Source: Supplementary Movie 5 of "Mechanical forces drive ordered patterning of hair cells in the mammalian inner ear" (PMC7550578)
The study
The authors image the organ of Corti, the hearing epithelium of the mouse cochlea, in fixed tissue and living explants, and combine this with mechanical models to ask how hair cells and supporting cells come to be arranged as they are.

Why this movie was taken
It is part of the live description of cell behaviour in untreated explants, here at embryonic day 17.5. The explant is from a ZO1-EGFP transgenic mouse; green marks tight junctions and so outlines cells at the apical surface. In the paper, rounder, more convex outlines are classed as hair cells and more concave ones as supporting cells. Single panel, confocal with Airyscan detector, maximum projection of a z-stack. Two red and two blue dots, added by the authors, mark two pairs of cells to follow. The printed clock (h:m) runs from -01:00 to 04:00 over 21 frames, about 15 min apart; what time zero refers to is not stated. The length of the white scale bar is not stated.

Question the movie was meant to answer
What happens to the marked cells, their shapes and their contacts with one another over these hours, if anything?

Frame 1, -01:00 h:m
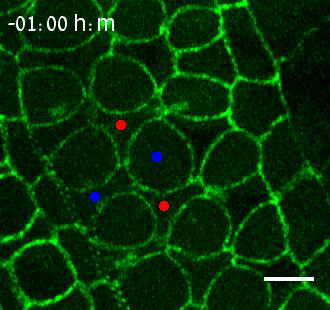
The organ of Corti is a mosaic of mechanosensory hair cells separated by supporting cells, all joined at their apices by tight junctions that seal the epithelium and, with adherens junctions, carry tension between cells. In other work, Notch-mediated lateral inhibition helps keep neighbours from both becoming hair cells. By E17.5 most of these cells have left the cell cycle, so further ordering must come largely from changes in shape and neighbours, probably driven by junctional tension, adhesion and tissue-scale forces.

ZO1-EGFP shows a partly ordered mosaic: rounded, convex hair-cell apices with supporting cells squeezed into concave gaps between them. The rounding suggests that hair cells resist deformation while supporting cells yield. Both red-marked cells look like supporting cells, lying on opposite sides of the blue-marked hair cell; the other blue-marked cell appears to be a supporting cell wedged between two unmarked hair cells. The four meet around a crowded spot beside the marked hair cell, where only a sliver separates it from the neighbouring hair cell. That layout suits a test for neighbour exchange, in which one pair loses contact as the other gains it. Which pair touches now is unclear, because junctions around the blue-marked supporting cell are faint and punctate, through either sparse ZO1 or weak signal.

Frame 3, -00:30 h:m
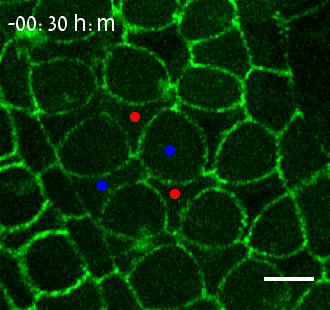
The mosaic holds its arrangement over this half hour, and the better-resolved junctions now suggest which marked cells touch. The blue-marked supporting cell appears to reach through the gap between its two flanking hair cells and meet the blue-marked hair cell along a short stretch of its edge. ZO1 bridges end that stretch on either side. Each is probably a short junction between the blue-marked supporting cell and one red-marked supporting cell, running across the narrow gap between two hair cells. The blue pair therefore seems to be in contact, which keeps the red pair apart and settles the question left open earlier.

For the red cells to meet, this blue contact would have to shrink to a point, but it has not clearly shortened. The hair cells stay rounded while the whole sheet shifts together, so its cells move as a coupled unit without yet exchanging neighbours. The diffuse ZO1 patches come and go between time points and do not mark lasting junction remodelling.

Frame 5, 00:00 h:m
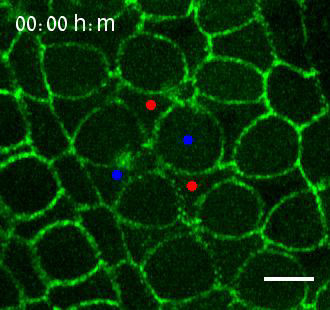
The blue-marked supporting cell and hair cell appear to remain in contact, so the red-marked supporting cells are still kept apart. The upper of the two ZO1 bridges that bound this contact is sharp, but the lower one is blurred, so a small change in the contact's length would be missed. The junction shows no large change; whether tension along it is balanced or is already shortening it slowly cannot be told here. A diffuse ZO1 patch now lies beside the contact, but similar patches have come and gone elsewhere, so it is weak evidence for remodelling.

The clearer adjustment is on the far side of the marked hair cell. The narrow gap to its unmarked hair-cell neighbour, on the side away from the blue-marked supporting cell, widens by roughly a quarter, and the short ZO1 bridge across it lengthens. Supporting cells probably accommodate this by stretching their apices, while both hair cells stay rounded. The sheet again moves together, without a visible neighbour exchange.

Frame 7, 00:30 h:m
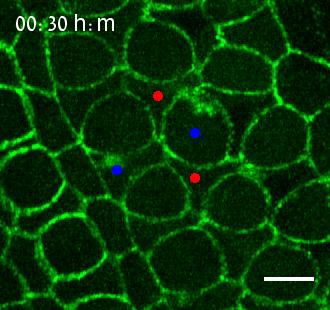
The contact between the blue-marked supporting cell and hair cell is shrinking, the first clear hint that these neighbours may be separating. It spanned about a third of the hair cell's width at -00:30 and spans about a quarter now: the two ZO1 bridges bounding it lie closer together, and the supporting cell meets the hair cell through a narrower tip. Contractile tension along the junction could drive this, or movement of the rounded hair cells around it; ZO1 cannot tell which. Because the lower bridge was blurred at 00:00, the exact onset is uncertain.

The unmarked hair cell on the upper side of that tip came closest to the marked hair cell at 00:15 and already stands slightly further off, so this approach was brief. The red-marked cells still do not visibly touch. The gap on the marked hair cell's far side keeps the wider spacing it had reached at 00:00. A new ZO1 patch over the marked hair cell appeared within 15 minutes without deforming its outline, so it probably plays no part in the shortening.

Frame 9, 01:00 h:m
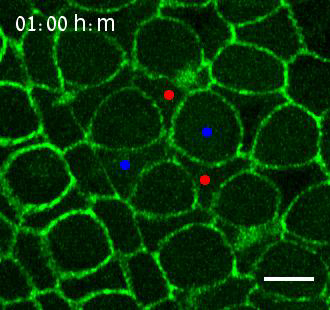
The blue-marked supporting cell still appears to touch the blue-marked hair cell through a narrow tip, and the shortening seen at 00:30 has continued slowly. The contact held its length at 00:45 and is now slightly shorter, a little under a quarter of the hair cell's width. The ZO1 bridges on either side of it remain separate, although faint ZO1 at the tip makes their ends hard to place. This gradual loss fits slow junction remodelling better than a sudden collapse, but ZO1 does not measure the tension or adhesion behind it. The red-marked supporting cells remain apart.

The ZO1 patch over the marked hair cell is gone within 15 minutes, leaving a smooth, round outline, which supports treating it as unrelated to the contact. With it gone, a short junction appears between that hair cell and its oval neighbour, bordering the upper red-marked cell; it may have been hidden rather than newly made. The far-side bridge keeps its length, and the sheet drifts with its neighbour relations intact.

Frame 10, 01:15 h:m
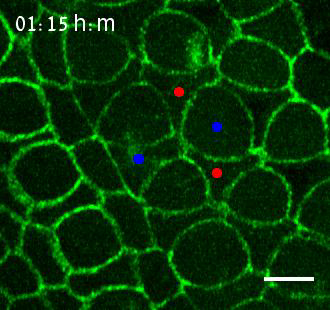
The blue-marked supporting cell still appears to reach the blue-marked hair cell through its narrow tip, keeping the red-marked supporting cells apart. The ZO1 bridges on either side of the tip move with the sheet and show no change in spacing over these 15 minutes, which is too short to distinguish a pause from the slow shortening seen since -00:30. About a quarter of the hair cell's width is still in contact, so no neighbour exchange is imminent.

Elsewhere, the blue-marked supporting cell's junction with the angular supporting cells on the side facing the thick-outlined hair cells stands out as a continuous, gently curved line, where it was faint before. Its endpoints and neighbours are unchanged, so it was probably there throughout and is now better resolved; rapid ZO1 recruitment is possible but less likely. A diffuse patch now blurs this cell's border with its upper hair-cell neighbour, while the patch beside the upper red-marked cell has cleared. Their turnover again leaves the mosaic intact, with hair cells rounded and supporting cells filling the gaps.

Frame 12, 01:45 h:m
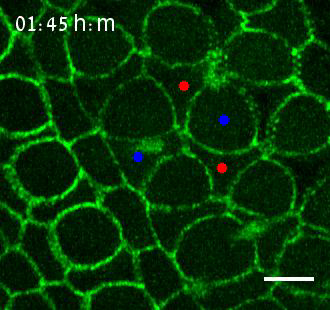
The contact between the blue-marked supporting cell and hair cell keeps shrinking, bringing the four marked cells closer to a shared corner. It fell from about a quarter of the hair cell's width at 01:15 to about one seventh at 01:30, and now the two ZO1 bridges bounding it almost converge on the hair cell. The lower bridge, probably the junction between the blue-marked supporting cell and lower red-marked cell, has lengthened as the gap between its two hair cells widened. Since the hair cells are moving apart here, tension along the contact or yielding supporting cells explain the loss more easily than hair cells squeezing the tip out, though none of these is measured. The red-marked cells still do not visibly touch, so no exchange has occurred.

Elsewhere, ZO1 becomes beaded within 15 minutes along the marked hair cell's outer side and nearby borders. The cells keep their shapes, so this could be local ZO1 clustering or movement during the z-scan rather than junction loss. A diffuse patch hides whether the marked hair cell still touches its oval neighbour.

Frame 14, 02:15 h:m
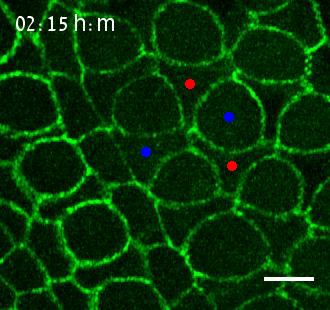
The contact between the blue-marked supporting cell and hair cell is now close to a point, so the four marked cells may almost share one corner. At 02:00 the two ZO1 bridges reached the marked hair cell at barely separate places; by 02:15 they run into a single bright spot on its edge. A remaining contact could be too short to resolve, and no new junction between the red-marked cells is clearly visible, so an exchange has not been shown. Meanwhile the narrow gaps between the marked hair cell and its two flanking neighbours, and the one on its far side, have all widened by more than half since the start. The supporting cells' apices therefore fill more space between hair cells, which argues against crowded hair cells squeezing the tip out and leaves junction tension or tissue-scale stretch as likelier causes.

With the diffuse patch gone, the marked hair cell still meets its oval neighbour at a bright vertex. ZO1 is continuous again along the hair cell's outer side, so the beading did not mark lasting junction loss. The blue-marked supporting cell's junction on the side facing the thick-outlined hair cells has dimmed but keeps its endpoints, which suggests fluctuating ZO1 signal, through turnover or focus, rather than detachment.

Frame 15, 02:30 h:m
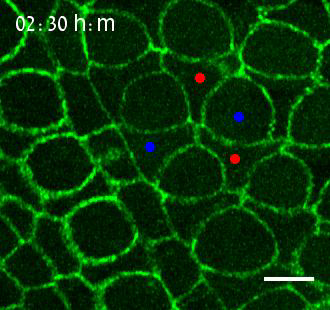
The blue-marked supporting cell and hair cell now appear to be separating, with the red-marked supporting cells perhaps beginning to touch between them. The two ZO1 bridges that converged on the hair cell's edge at 02:15 now seem to meet just short of it, and a very short ZO1 link joins their meeting point to the hair cell. If that link is a junction, the red-marked cells lie on either side of it, so it would be their first contact and the start of a neighbour exchange. Tension that shrank the old contact may now be giving way to growth of a new one, perhaps helped by the wider spacing of the hair cells. The link is less than a tenth of the hair cell's width, near the resolution limit, so a persistent four-cell corner is still possible.

The blue-marked supporting cell's junction on the side facing the thick-outlined hair cells is clear again with the same endpoints, supporting signal fluctuation rather than detachment. Hair cells elsewhere stay rounded and keep their neighbours.

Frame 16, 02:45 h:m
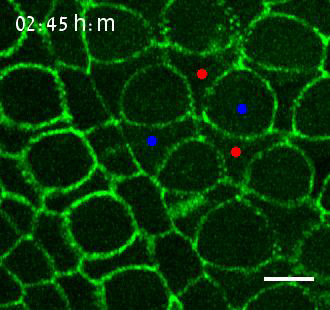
The red-marked supporting cells probably keep their new, very short contact, and the blue-marked supporting cell still stops just short of the blue-marked hair cell. The meeting point of the two ZO1 bridges again sits slightly off the hair cell's edge, joined to it by a short, weak link. Its persistence into a second time point makes a neighbour exchange more likely. The link has not clearly lengthened, so the new junction may be growing slowly, or the cells may be lingering near a four-cell corner. The lower bridge has faded but still spans the gap between its hair cells, which fits fluctuating ZO1 or focus better than detachment.

Elsewhere, a broad ZO1 band appears in the supporting cell below the lower flanking hair cell. Its diffuse form and unchanged surroundings suggest another transient apical patch, not a new junction dividing the cell. The hair cell above the upper red-marked cell shows beaded ZO1, but earlier beading proved reversible.

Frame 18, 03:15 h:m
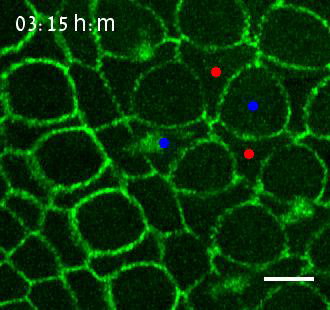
The neighbour exchange now looks real: the blue-marked supporting cell has withdrawn from the blue-marked hair cell, and the red-marked supporting cells share a short junction in its place. The two ZO1 bridges meet off the hair cell's edge, and the link from there to the hair cell, weak at 02:45, is distinct at 03:00 and 03:15. This three-way junction makes a lingering four-cell corner less likely. The new contact stays very short, about a tenth of the hair cell's width, with no clear growth since 03:00, so its clearer ZO1 could reflect junction maturation or simply better focus. A drop in tension or growing adhesion between the red-marked cells could stabilise it, but neither is measured.

The ZO1 band in the supporting cell below the lower flanking hair cell breaks up and disappears without dividing the cell, confirming it as transient. A patch over the marked hair cell's upper edge is also gone within 15 minutes. Another, in the blue-marked supporting cell, persists and obscures part of its junction on the side facing the thick-outlined hair cells, whose ends remain visible.

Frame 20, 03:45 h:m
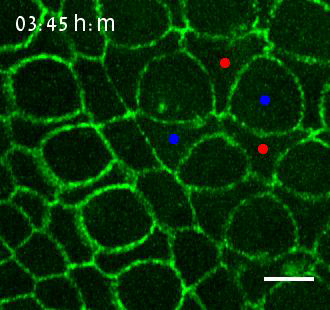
The neighbour exchange holds: the red-marked supporting cells still appear to share their short junction, and the blue-marked supporting cell has not regained the blue-marked hair cell. The ZO1 link from the bridges' meeting point to the marked hair cell becomes beaded at 03:30 but is bright again at 03:45, without clear lengthening. The new contact therefore seems stable but hardly growing. Lack of room is an unlikely reason, because the gaps between the marked hair cell and its neighbours are now about twice as wide as at the start; weak tension or adhesion along the new junction is possible but unmeasured. The lower bridge, separating the blue-marked supporting cell from the lower red-marked cell, is now faint. Its earlier fading reversed, so loss of ZO1 signal or focus is more likely than junction opening.

The patch in the blue-marked supporting cell is gone by 03:30, exposing its junction on the side facing the thick-outlined hair cells with the same endpoints. ZO1 beading along the upper flanking hair cell also resolves within 15 minutes, leaving its outline continuous. The marked and upper flanking hair cells look over a tenth larger than at 03:15, through apical expansion or a change in tilt. These changes contrast with the exchanged contact, which has now persisted for over an hour.

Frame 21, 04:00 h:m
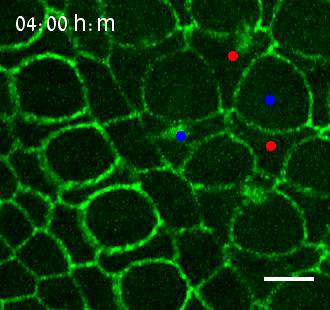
The neighbour exchange persists to the end of the movie: the red-marked supporting cells still share their short junction, and the blue-marked supporting cell remains cut off from the blue-marked hair cell. The lower bridge, faint at 03:45, is again a distinct ZO1 line from the top of the lower flanking hair cell to the three-way meeting point, so its fading reflected signal or focus rather than junction opening. The red cells' contact has not clearly lengthened, so the exchange is stable for about 90 minutes but barely extended.

Diffuse ZO1 patches reappear in the blue-marked supporting cell and beside the upper red-marked cell, and the upper flanking hair cell's outline dims, with no visible change of neighbours. Overall, the old contact shrank gradually over a couple of hours and supporting cells swapped contacts, while hair cells stayed round, spread further apart and drifted with the sheet. Such exchanges could let hair cells reposition without division or junction opening. Junction tension or tissue-scale stretch could drive them, but this movie measures neither, and the widening gaps make hair-cell crowding a poor explanation.

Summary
The organ of Corti is a junction-coupled sheet in which rounded hair cells sit among supporting cells that fill the spaces between them. Because ZO1-labelled junctions keep the cells joined, they must rearrange by shrinking some contacts and making others. The mosaic drifts as a unit throughout. The blue-marked supporting cell at first appeared to reach between two hair cells to the blue-marked hair cell, separating the red-marked supporting cells. That contact shortened gradually, from about a third of the hair cell's width at -00:30 to a quarter by 00:30–01:15 and a seventh at 01:30, and was close to a four-cell point at 02:15. From 02:30 the blue pair appeared separated, with a very short link between the red cells. The link became distinct by 03:00 and persisted to 04:00, about a tenth of a hair cell wide, without clear growth. Over the same hours the narrow gaps between the marked hair cell and its neighbours roughly doubled. Hair cells stayed rounded, and no division or lasting junction opening was visible around the marked cells. Junctional tension or tissue-scale stretch could have driven the exchange, but neither was measured.

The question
The marked cells most likely exchange neighbours: the blue supporting cell loses the blue hair cell, and the two red supporting cells meet between them. The hair cell keeps its rounded outline, while the blue supporting cell's tip narrows and withdraws. The movie answers this partly, but with good support. The approach runs from about 00:30 to 02:15, the first separation is visible at 02:30 and 02:45, and the outcome from 03:00 to 04:00. The starting contact is faint at -01:00, and the new one stays near the resolution limit, so the exact moment of exchange is uncertain. One event cannot show how common such exchanges are or whether they improve order.

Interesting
1. The new contact persists for about 90 minutes but barely lengthens, although the hair cells around it have moved apart, so lack of room is not an obvious limit. Low tension difference or weak adhesion might hold it short, or the exchange might be reversible. I am moderately sure. Longer imaging, with laser cuts of old and new junctions, would test this.

2. A row of hair cells with thick, bright ZO1 outlines lies beyond a band of angular cells. These are probably inner hair cells and pillar cells, which separate the inner hair cells from the first outer row (guinea pig, PMC3492263). That would place the exchange among outer hair cells, and the blue-marked supporting cell, wedged between two first-row hair cells beside that band, may be an outer pillar cell. The stronger ZO1 could mean different junction composition or tension, or merely different depth. I am fairly sure of the contrast, less of the identities. Staining for cell-type markers and myosin II, with full z-stacks, would help.

3. Diffuse ZO1 patches appear and vanish, often within 15 minutes, without lasting shape change. They could be apical ZO1 pools, membrane protrusions or signal from another depth merged by projection. Their transience is clear but their nature is not. Faster z-stacks with membrane and actin labels could distinguish these.

